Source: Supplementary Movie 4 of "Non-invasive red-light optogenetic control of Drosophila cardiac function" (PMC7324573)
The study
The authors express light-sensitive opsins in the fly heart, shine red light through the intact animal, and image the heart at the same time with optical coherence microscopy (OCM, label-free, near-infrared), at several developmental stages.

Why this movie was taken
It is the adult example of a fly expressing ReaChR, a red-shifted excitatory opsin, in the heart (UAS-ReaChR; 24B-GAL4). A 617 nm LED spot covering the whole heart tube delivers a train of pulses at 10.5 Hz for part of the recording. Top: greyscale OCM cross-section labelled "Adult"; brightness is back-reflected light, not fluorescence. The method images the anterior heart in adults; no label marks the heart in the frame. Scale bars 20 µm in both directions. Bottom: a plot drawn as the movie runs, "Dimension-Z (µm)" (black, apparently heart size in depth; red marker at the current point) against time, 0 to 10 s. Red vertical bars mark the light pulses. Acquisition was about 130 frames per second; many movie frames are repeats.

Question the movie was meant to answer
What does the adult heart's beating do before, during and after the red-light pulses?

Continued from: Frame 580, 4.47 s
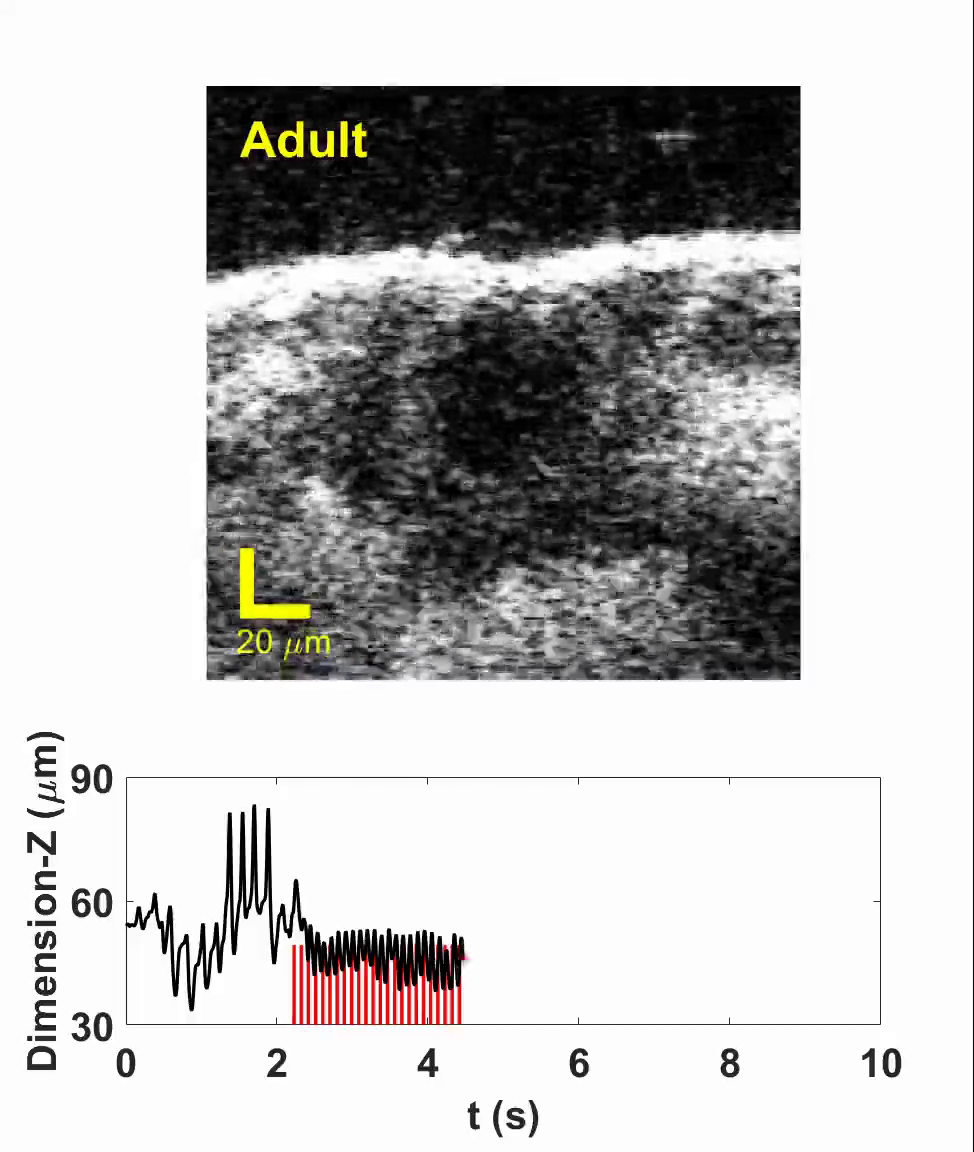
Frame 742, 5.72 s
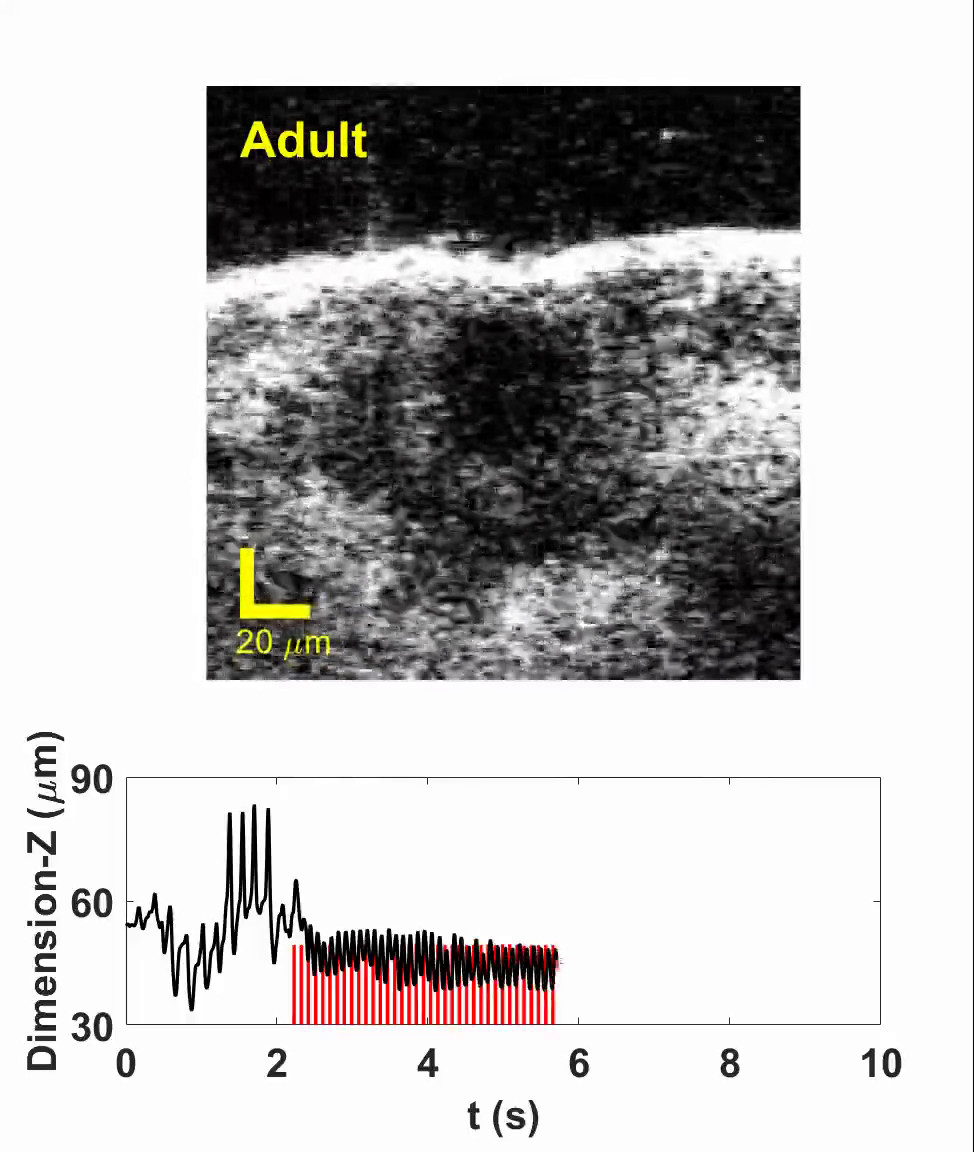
The heart stays captured for a further 13 or so flashes, making about 37 consecutive flashes in 3.5 s with no sign of the slower intrinsic rhythm.

The heart still relaxes between flashes, but a little less fully. Its relaxed width slips from about 64 to 60 µm while its squeezed width stays near 43-44 µm, and the cuticle is now nearly steady in depth. The squeeze also comes slightly later, about 57 ms after the flash instead of 50. ReaChR closes slowly, with a time constant of about 360 ms in cultured cells (PMC5931537), so channels probably stay partly open from one flash to the next. A standing inward current would hold some calcium in the cardiomyocytes and shorten refilling, yet the re-widening shows no sustained contracture.

When the lumen is narrow, a paler band separates it from a second dark space on one side; the band fades when the lumen is broad. It is probably the side wall drawn inward, with hemolymph outside it, which supports the sideways squeeze.

In the current frame the lumen is narrow, near 45 µm deep. Depth peaks slip to about 49 µm while minima hold near 38-40 µm, consistent with slightly less refilling.

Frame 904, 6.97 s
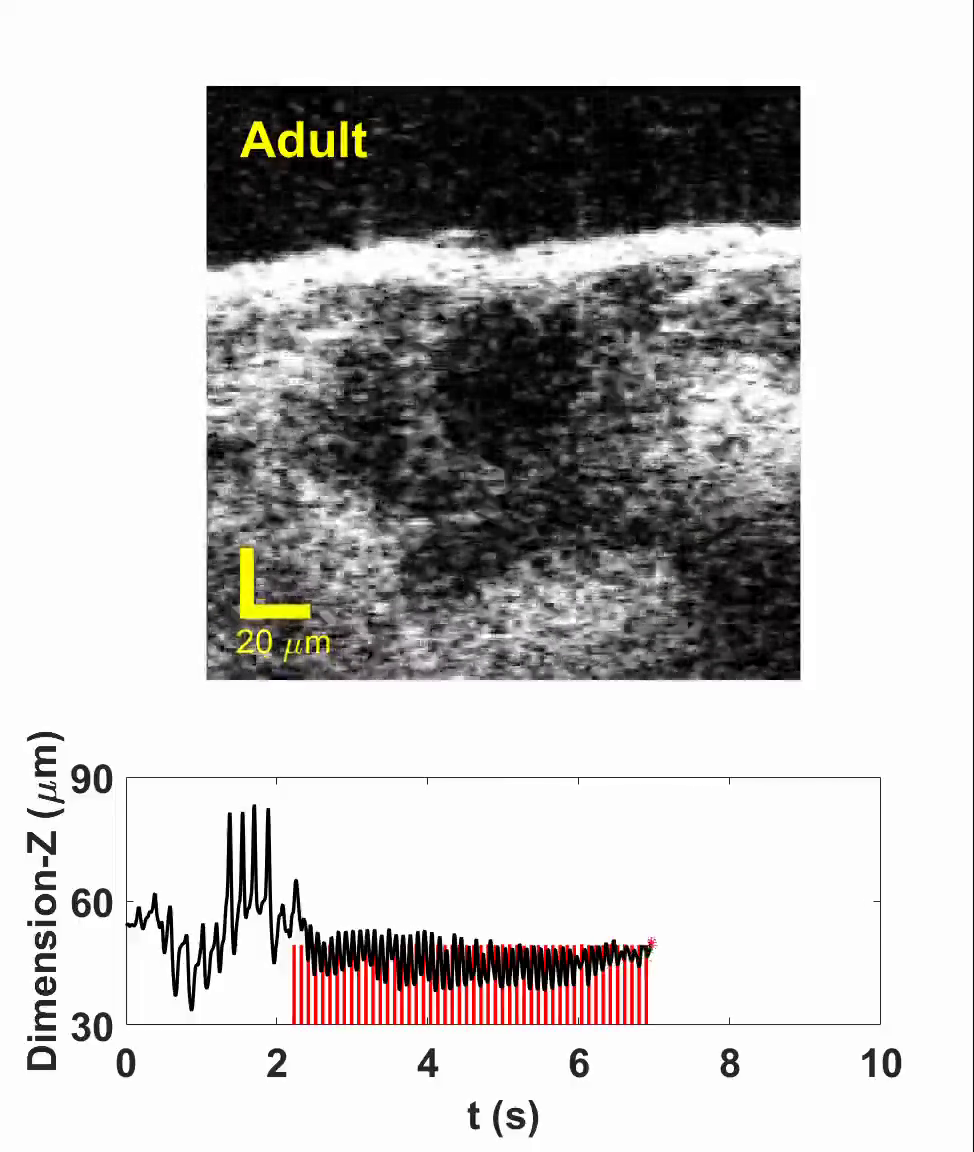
The heart still follows the light through about 13 more flashes, some 50 since the train began, even though the plotted depth swing fades. From about 6 s the depth minima climb from about 40 to 45 µm while peaks stay near 48-50 µm, leaving only about 3-5 µm per cycle. The side walls nonetheless draw in once after every flash, so the small ripples do not hide missed beats.

The heart is failing to reopen fully rather than failing to contract. Its relaxed width falls to about 57 µm, from 68 µm early in the train, while its squeezed width holds near 43 µm. Slow ReaChR closure, leaving a standing current and residual calcium in the cardiomyocytes, would explain this; slow tissue drift through the plane could contribute, though the cuticle hardly moves in depth here.

The response is also lagging. The squeeze now peaks some 60-65 ms after the flash, against about 50 ms at the start, and the current frame, with the lumen narrow about 65 ms after a flash, fits that. Slower conduction or slower force development in partly depolarised muscle could cause it. The slower intrinsic rhythm has not returned.

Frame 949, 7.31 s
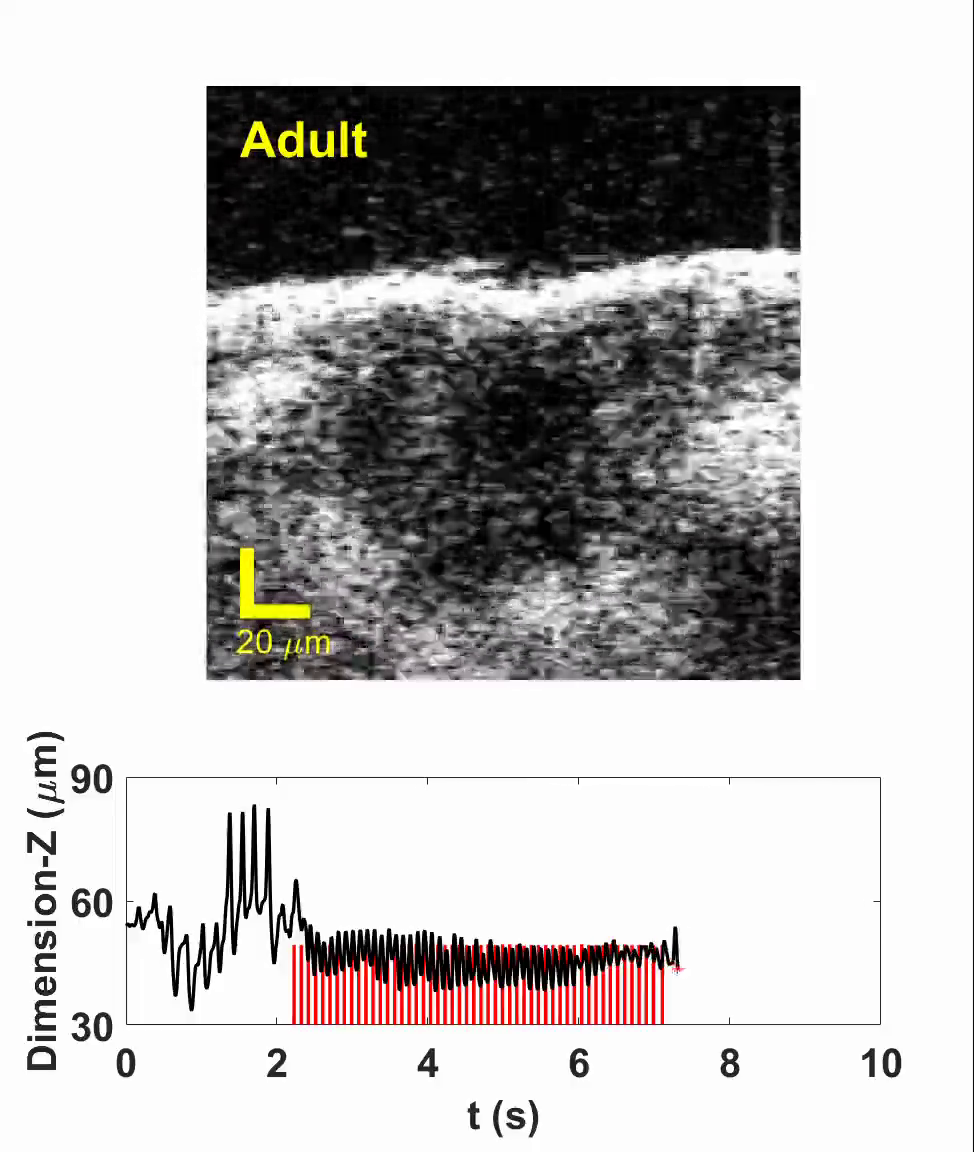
The heart has just lost its light drive and has made its first beat without it. The last two flashes come at about 6.99 and 7.11 s, and none follows at the next two due times. Both still draw a squeeze: the lumen is broad at 7.01 s and narrow by 7.06-7.08 s, then widens and narrows again by 7.18 s. These squeezes come some 60-80 ms after their flashes, still later than at the start of the train, and depth swings by only about 4-6 µm.

Without a new flash, the lumen re-widens by 7.25 s, so the cardiomyocytes relax promptly. Depth then jumps to about 54 µm and falls to 43 µm as the lumen narrows again, about 0.15 s after the last paced squeeze. That is longer than the paced interval but shorter than the earlier intrinsic 0.17 s. Recovering pacemaker depolarisation is the likely cause, probably hastened by ReaChR channels that have not yet closed.

The cuticle sinks by about 8 µm between 7.15 s and the current frame. Body-wall muscle changing tension as the light stops could do this, and it makes this depth swing uncertain.

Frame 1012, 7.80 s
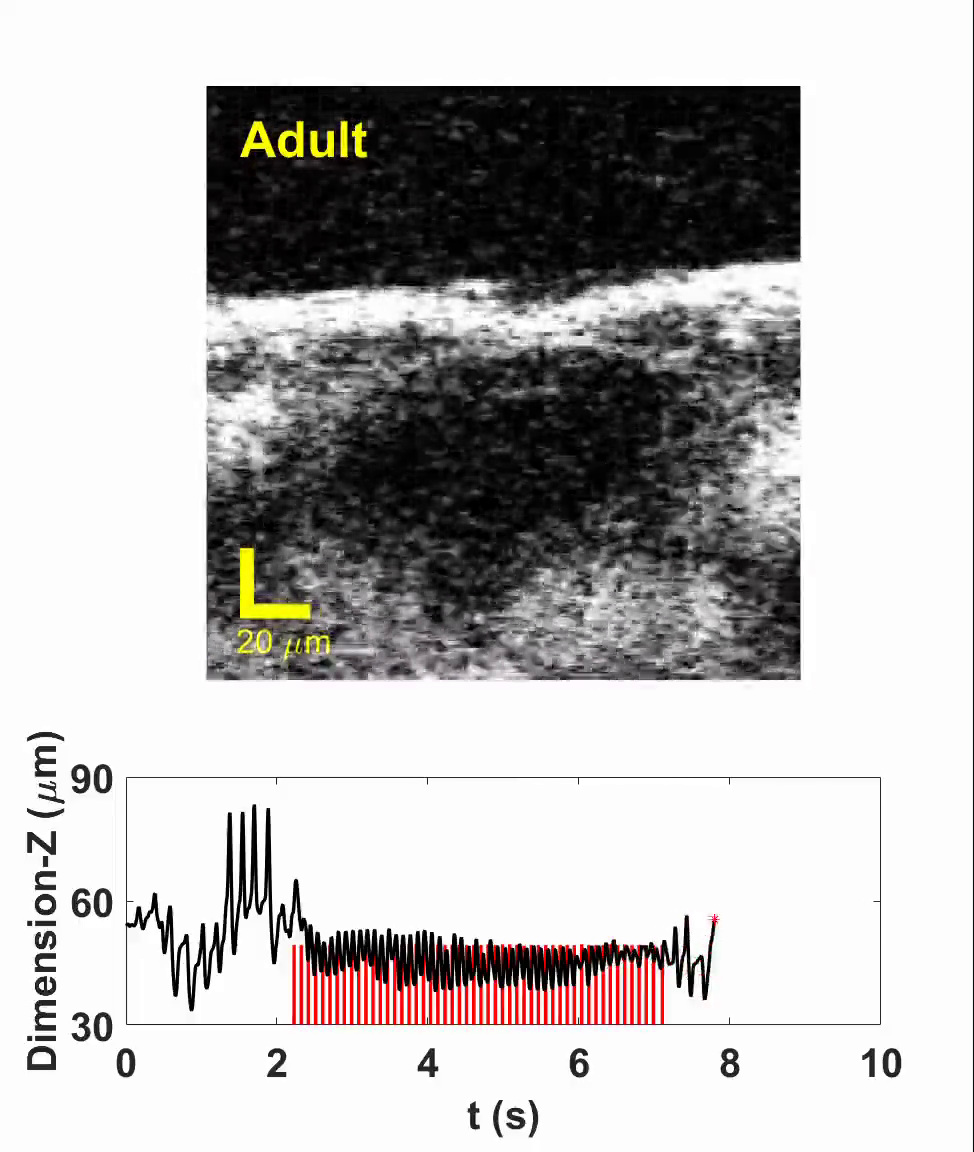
The heart is back on its own pacemaker, with no light pulses and two more beats after the one at about 7.33 s. The lumen re-widens by 7.39 s, narrows to a core with the pale band beside it at 7.48 s, is broad at 7.56-7.62 s, and is narrow again at 7.68 s. Intervals of about 0.15 and then 0.2 s bracket the pre-light rhythm. Prompt recovery suggests that some 50 paced beats neither exhausted the cardiomyocytes nor left their pacemaker suppressed for long.

The heart also reopens further. The lumen relaxes to about 80 µm or more across, against less than 60 µm late in the train, and still squeezes to about 45 µm; depth swings by up to about 20 µm. Longer intervals, and ReaChR channels closing, probably allow fuller calcium removal and refilling. But the cuticle sank about 11 µm in all before settling at about 7.4 s, so the plane may now cut a wider part of the heart, and strength cannot be compared safely with the paced beats.

In the current frame the lumen is broad and its roof has risen toward the cuticle, at about 56 µm, which fits late filling or the start of the next beat.

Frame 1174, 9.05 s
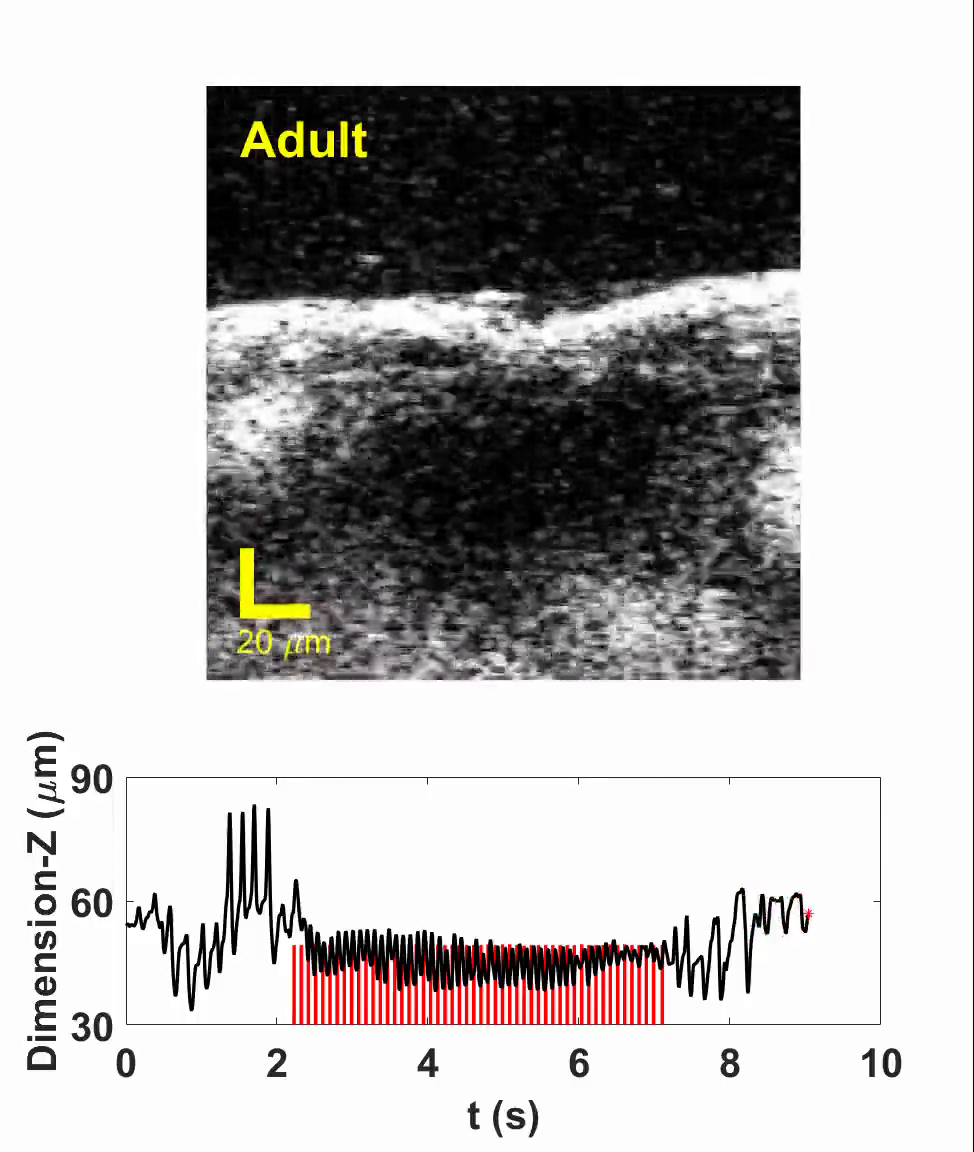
The heart keeps beating on its own pacemaker but slows, and it spends longer relaxed. Squeezes at about 7.89, 8.24, 8.50, 8.75 and 9.00 s set intervals of 0.35 and then about 0.25 s, roughly 4 beats per second against about 5-6 before the light. The small depth notch near 8.4 s has no squeeze of the lumen behind it, so no weak beat is hidden there.

The squeeze at 8.24 s draws the broad lumen into a compact core as depth falls to about 38 µm. The later dips look shallow, from about 60 to 53 µm, yet at 8.50 and 8.75 s the lumen still draws in from about 100 to 50 µm across and loses about half its area. These are real, full contractions that depth understates.

The first intervals after the train lengthen from about 0.15 s to 0.2 s and then 0.25 s or more, over roughly the time in which slowly closing ReaChR would lose its current. Fading residual depolarisation is therefore one explanation for the slowing; spontaneous drift or neural and hormonal input are others.

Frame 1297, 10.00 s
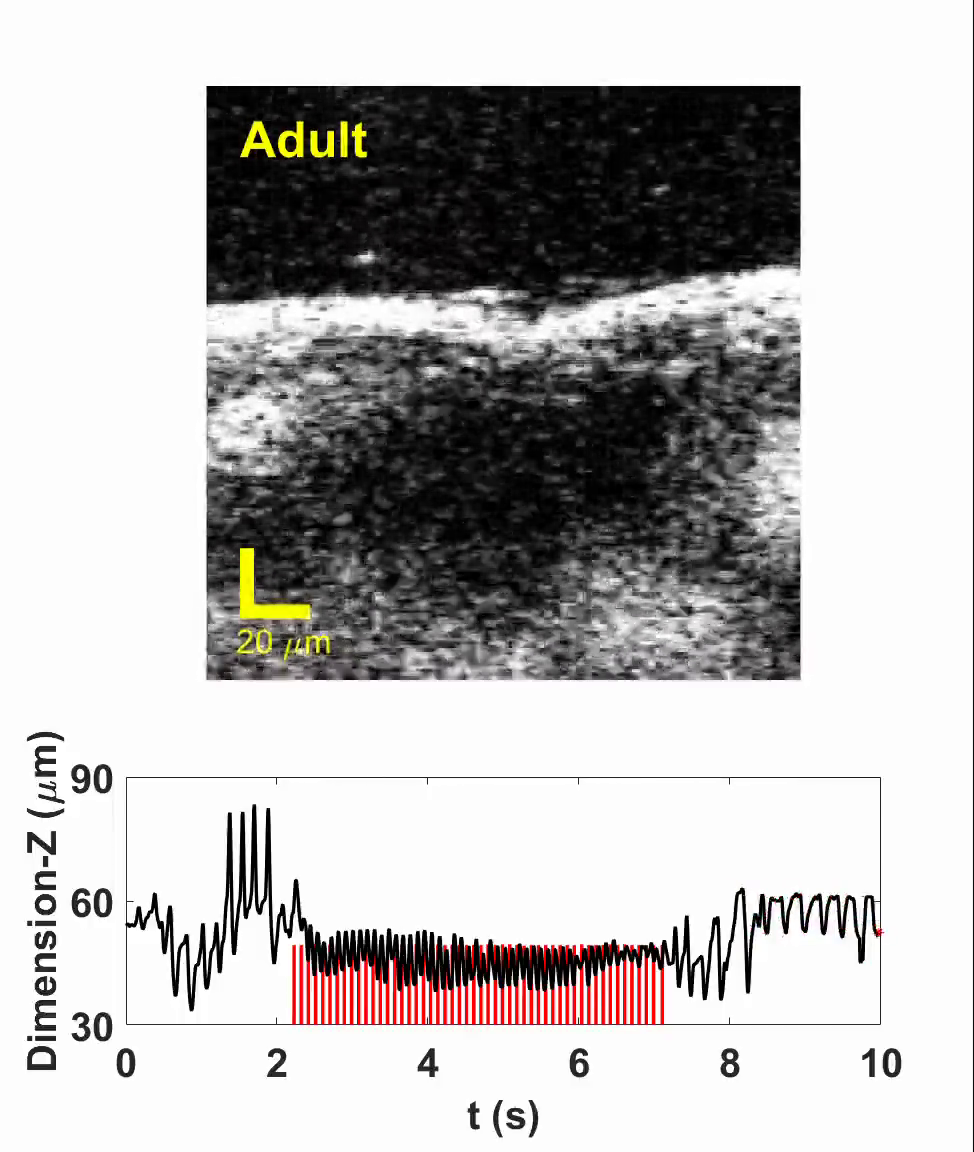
The heart settles into a slow, regular intrinsic rhythm. Squeezes at about 9.26, 9.49, 9.72 and 9.95 s come 0.23-0.25 s apart, so about 4 beats per second has now held for over a second. The pacemaker has probably found a stable slower rate, but one light train cannot show that the light caused it.

The cardiomyocytes spend most of each cycle relaxed. The lumen is broad beneath the cuticle at 9.21, 9.37 and 9.85 s, with depth near 60 µm, and is drawn in to a compact core, about half its relaxed width, at 9.49 s. The current frame, near 52 µm, catches the lumen reopening about 45 ms after the last squeeze. The 9.72 s dip reaches about 45 µm while its neighbours stop near 52 µm, although the sideways squeezes are alike, so depth alone does not report beat strength.

Overall, the heart went from an uneven 5-6 beats per second to one beat per flash at 10.5 Hz, then resumed its own rhythm promptly and slowed to about 4.

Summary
The adult fly heart is a myogenic tube: its cardiomyocytes depolarise spontaneously, admit calcium and squeeze hemolymph along, then relax and refill. Here they also carry ReaChR, which should depolarise them at each 617 nm flash. From 0 to 2.2 s the heart beat on its own pacemaker, speeding from just under 5 to about 6 beats per second. Depth swings were very uneven, but every squeeze cut lumen area by about half. Flashes ran from about 2.22 to 7.11 s. The first squeeze fell when a spontaneous beat was due, but from the second flash the heart followed at about 0.095 s intervals, one sideways squeeze per flash, through some 50 flashes. Across the train its relaxed width shrank from about 68 to 57 µm while its squeezed width changed less, and the squeeze came later, at 60-65 ms instead of 50 ms after the flash. The body wall moved with the flashes too. After the last flash the heart beat again by 7.33 s, at intervals of 0.15-0.2 s. It then slowed, and from about 8.5 s held near 4 beats per second, spending most of each cycle relaxed.

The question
The heart beat at 5-6 beats per second before the light, once per flash at 10.5 Hz during it, and on its own rhythm within about 0.2 s afterwards, later slowing to about 4. The movie answers the rate question clearly: the side walls confirm every beat, including at 6-7 s where depth ripples are tiny. The authors' legend gives a resting rate of 8.1 Hz; neither the depth trace nor the lumen shows that rate in these 10 s. The movie answers less about contraction strength, because depth misses sideways narrowing and the tissue shifts in the plane when the light starts and stops. Capture through ReaChR in cardiomyocytes is well supported by the timing, but one animal without an opsin-free or retinal-free control cannot prove it.

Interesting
1. During the train the heart reopens less and responds later, while still squeezing to about the same width. ReaChR closes slowly, with a time constant near 360 ms in cultured cells (PMC5931537), so a standing current could build up between flashes 95 ms apart. Its decay could also explain why beats start 0.15 s apart after the light and then lengthen. Confidence in the pattern is moderate, in the cause low. The same train with a fast-closing opsin, plus calcium imaging, would test it.

2. The body wall responds to the light. The cuticle lifts 4-5 µm after the first flash, sinks and dents, bobs 1-3 µm per flash, and drops about 11 µm more after the last; it is still during spontaneous beats. Confidence in the link to light is high for the bobbing and moderate for the slower shifts. ReaChR in body-wall muscle is likely, a startle possible. A heart-restricted driver, such as tinC-GAL4, would test it, and would also show whether body-wall pull helps squeeze the heart.

3. The heart squeezes largely sideways: depth peaks at the onset of contraction, and some shallow dips accompany full squeezes. The roof may be tethered to the cuticle. Confidence is high for the sideways squeeze, low for tethering. Tracing lumen area in several planes, with a fluorescent wall marker, would test it.

